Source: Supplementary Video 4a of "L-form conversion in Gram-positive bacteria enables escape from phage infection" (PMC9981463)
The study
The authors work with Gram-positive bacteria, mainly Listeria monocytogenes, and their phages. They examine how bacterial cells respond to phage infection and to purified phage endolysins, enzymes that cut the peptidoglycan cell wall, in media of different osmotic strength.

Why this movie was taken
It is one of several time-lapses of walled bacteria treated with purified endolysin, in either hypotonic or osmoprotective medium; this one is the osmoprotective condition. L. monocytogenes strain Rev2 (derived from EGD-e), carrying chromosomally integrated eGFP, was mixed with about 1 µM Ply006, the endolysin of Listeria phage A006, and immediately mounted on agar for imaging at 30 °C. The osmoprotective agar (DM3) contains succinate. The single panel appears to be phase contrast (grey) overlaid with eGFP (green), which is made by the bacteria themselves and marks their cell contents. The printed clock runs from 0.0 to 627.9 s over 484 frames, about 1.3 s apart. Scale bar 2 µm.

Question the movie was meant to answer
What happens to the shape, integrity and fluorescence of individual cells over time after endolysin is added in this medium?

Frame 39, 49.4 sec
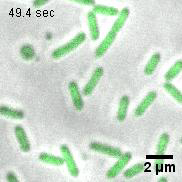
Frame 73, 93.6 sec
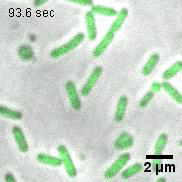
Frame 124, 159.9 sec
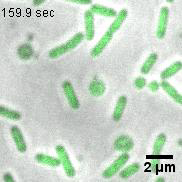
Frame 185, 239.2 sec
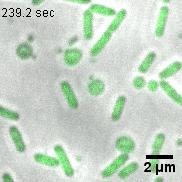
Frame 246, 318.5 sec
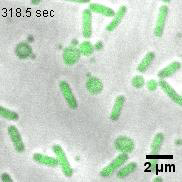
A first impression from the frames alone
Fluorescent cytosol leaves ahead of phase-dense material during extrusion. Seen: the bleb brightens with eGFP while both rod halves lose fluorescence but stay dark in phase, one of them for tens of seconds. The first escaping cell (frames 1-14) and the lower daughter of the double rod (frames 207-221) also leave dark, weakly fluorescent pieces. Inference: a narrow wall gap may sieve cytoplasm, passing small soluble protein before nucleoid and ribosomes, so protoplasts could differ in composition from their parent. Phase contrast of the remaining wall and focus could exaggerate this.

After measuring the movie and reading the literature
Soluble protein escapes before the bacterium's denser contents
In two Listeria cells that slowly squeezed out of an enzyme-cut wall, the free green protein moved into the emerging bubble some 10-20 seconds before most of the optically dense cell contents; what the dense contents are, and why they lag, was not tested.

Not tested first: nothing in these movies labels nucleoid or ribosomes, and the wall gap is below resolution, so the cause of what follows is open.

Listeria treated with endolysin in protective medium squeeze out through a hole in the wall. The question was whether soluble green protein leaves before the optically dense contents. In 2 of 2 slow-blebbing cells measured, it does.

For the flagged cell, Supplementary Video 4b supplies the same cell in phase alone, offset by 133 frames, so darkness is free of green signal. In the roughly 17 s after a bleb appeared at midcell, both rod halves lost about a third of their GFP (66 to 45, 69 to 47) while darkness fell 6%. A neighbour lost 7% and 8%, so the corrected GFP loss is about 27% with no loss of darkness. Summed GFP did not fall in this stage, and the bleb became brighter than the rod had been. The rod narrowed only 5-7%. The left half then lost both signals within about three frames, leaving little visible: it had not been empty wall.

A second cell repeats this at its pole: GFP -35%, darkness -4%, a very bright bleb. Its remaining rod rounded up into a second body, with GFP-to-darkness 0.81-0.97 against 1.09-1.23 in the first, up to frame 340. That is one pair, and the gap narrowed with time.

Several results limit the claim. After the slow stage, the focal cell's right half loses both signals together. Summed GFP later rises about 9-10% and summed darkness falls, so neither is an exact budget. One fast cell shows only a hint, another no resolvable lag, and the first escaping cell is dim throughout. Phase darkness is not mass, and halos affect blebs.

The likely reading is partition: mobile protein follows fluid into the bleb while denser material, perhaps nucleoid or polysomes, lags. A narrow gap as sieve is less likely, since a cryotomogram shows granular content in a small bleb.

The paper describes protrusions that fill with cytosol, including DNA, but the text passages, Figs 3 and 4 and supplement passages opened do not compare GFP with phase; Fig. 3h is phase only. The nearest paper opened shows GFP-marked nucleoids passing wall lesions in B. subtilis, without a soluble marker. A related one shows holes and density loss in dying cells. What remains as new is the measured lead in two cells of one compressed movie, worth a two-colour test.

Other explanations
1. Phase contrast hides a real loss of bulk cytoplasm (nonlinearity, halo). For: darkness is not mass; blebs lie in or near halos; summed darkness is not conserved. Against: width falls only 5-7%, and the right half later shows graded darkness (73, 62, 40, 22). 0.15.
2. Water entry dilutes the cell. Against: darkness should fall too, and GFP accumulates in the bleb. 0.05.
3. Focus, bleaching, compression or channel bleed. For: neighbour GFP falls 7% over the same frames; chroma is blurred. Against: the effect is four times larger, phase comes from an independent movie in the focal cell, and luma and chroma agree in the rod. No duplicate frames. 0.05.
4. Dark halves are empty wall. Refuted in the focal cell: the emptied left half drops to darkness 4-18.
5. Narrow-gap sieve versus retention by the dense network: not separable here. The left half passes within about 3 frames, so any barrier was transient; Fig. 4b(ii) shows granular content in a small bleb, against a strict sieve.
6. The two bodies of the second cell differ through halo, size or an incomplete seal. For: one pair, compressed overlay, and the gap narrows. Against: GFP itself differs at similar size. Open.

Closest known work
Nearest: PMC5847170 (opened, passages; lysozyme-promoted L-forms of B. subtilis). HbsU-GFP nucleoids pass out of walled cells, and lesions large enough for an intact nucleoid are suggested. Same: the nucleoid as cargo that may limit escape. Differs: no free protein compared and no delay measured in the passages read. Left as new: the measured lead of free GFP over phase darkness in 2 slow-blebbing cells.
PMC5589764 (opened, passages; prophage endolysin, B. subtilis): 40-200 nm holes, protruding membrane, reduced cytoplasmic density late, ghosts. Differs: dying cells; no sorting found in the passages read.
PMC8372035 (opened, passages; beta-lactam bulging, E. coli): bulge mechanics; no content partition in the passages read.
Not opened, context only: PMC4834629 (explosive lysis), PMC13008352 (poroelastic cytoplasm), PMC7264237 (protoplast vacuoles).

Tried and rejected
Phase from the main movie's red/blue channels was suspect because colour is stored at low resolution; 4b replaced it for the focal cell, but the other cells have no such companion. First escaping cell dropped: its protoplast is equally dim. Wide-window ratios of small remnants were unstable. The rod with GFP/darkness 0.08 is whole-cell GFP loss, a different event. The fast V-pair rod gave no usable lag. Ten searches found no report of the delay; one returned only surgical papers, so the negative is modest.

